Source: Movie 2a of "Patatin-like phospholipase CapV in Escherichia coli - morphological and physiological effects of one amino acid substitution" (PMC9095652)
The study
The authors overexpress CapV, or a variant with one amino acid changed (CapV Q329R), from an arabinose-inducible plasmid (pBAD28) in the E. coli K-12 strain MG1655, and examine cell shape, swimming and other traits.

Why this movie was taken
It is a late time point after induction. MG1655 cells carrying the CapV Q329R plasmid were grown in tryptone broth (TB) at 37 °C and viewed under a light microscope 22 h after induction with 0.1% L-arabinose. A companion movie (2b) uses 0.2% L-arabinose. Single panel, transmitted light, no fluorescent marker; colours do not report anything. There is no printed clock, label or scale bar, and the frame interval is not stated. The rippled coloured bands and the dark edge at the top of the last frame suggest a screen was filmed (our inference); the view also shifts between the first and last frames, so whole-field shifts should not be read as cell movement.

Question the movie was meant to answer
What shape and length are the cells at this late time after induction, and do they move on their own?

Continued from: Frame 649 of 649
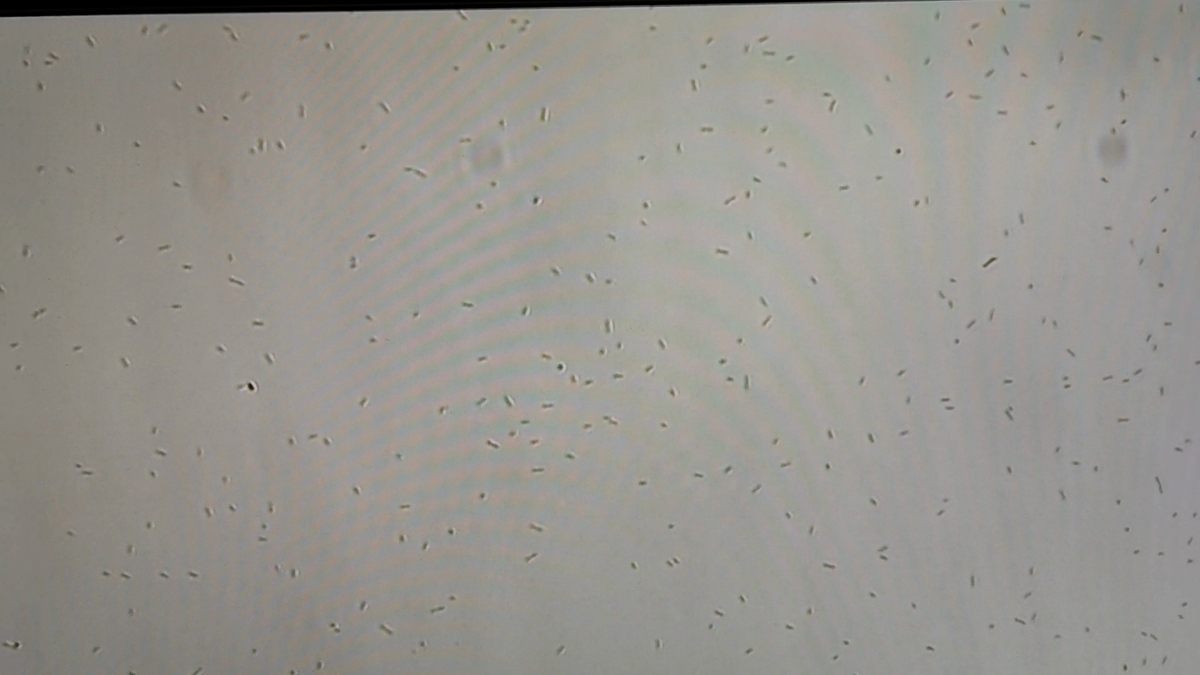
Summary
*E. coli* elongates by inserting peptidoglycan along its sidewall and divides by FtsZ-guided septation; blocking septation makes filaments. Proton flow through its motors turns the flagella. In a companion movie 6 h after induction with 0.1% arabinose, CapV Q329R cells are mostly long filaments, yet here at 22 h the cells are mainly single short rods, a few two to three times the usual length. Frame numbers are the only times within the movie.

From frames 1 to 397, rods exchange neighbours without lasting clumps, the typical swimmer advancing about a fifth of its length per frame; around frame 183 two swimmers meet and pass in nearly opposite directions. Between frames 397 and 401 nearly all cells, stuck ones included, are replaced, probably by a shift to another part of the slide. A current then carries the new cells along until about frame 455. From there to 649, rods again travel steadily on different headings. About one body in ten barely moves. The round body and long dark rod stay sharp throughout and keep step with blurred optical smudges, so they are most likely dirt, not cells. No division, elongation or long filament is seen.

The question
At 22 h with 0.1% arabinose, the cells are predominantly short rods, and many move on their own. Frames 1, 165, 383, 529 and 649 all show the shape, including after the population changed. Self-propulsion is best shown in frames 1–397, where headings cancel out and rods move along their long axes, and in 529–611, where paths cross on different headings. Frames 397 to about 455 cannot be used for this.

The movie answers clearly for general shape and the presence of swimming, but only partly for length and speed: there is no scale bar, known frame interval, or vector control at 22 h. The companion movie with 0.2% arabinose also shows short rods at 22 h. Neither shows whether these particular cells were ever filamentous.

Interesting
First, the short-cell state itself: filaments like those at 6 h may have divided as arabinose ran down, or short cells, perhaps with lost or mutated plasmid, may have outgrown them. Stationary phase may also shorten cells. I am confident of the state but not its cause. Following single cells from induction, measuring CapV and arabinose, re-inducing, and sequencing plasmids would separate these.

Second, speed differs about twofold or more among swimmers, yet it shows no clear relation to length, and rods about twice the usual length can swim well. Modest elongation is therefore compatible with motility (fairly sure); the source of variation is unknown. Tracking with a known interval, flagellar staining and a membrane-potential dye could relate speed to flagella and energy.

Third, many paths curve, and some cells turn tightly or double back. Arcs bend both ways about equally, so circling beside one glass surface is not enough to explain them; tumbles, or unequal thrust from the flagellar bundle, are possible. I am unsure which. High-speed tracking at several depths, with vector-control and non-tumbling *cheY* cells, would test it.

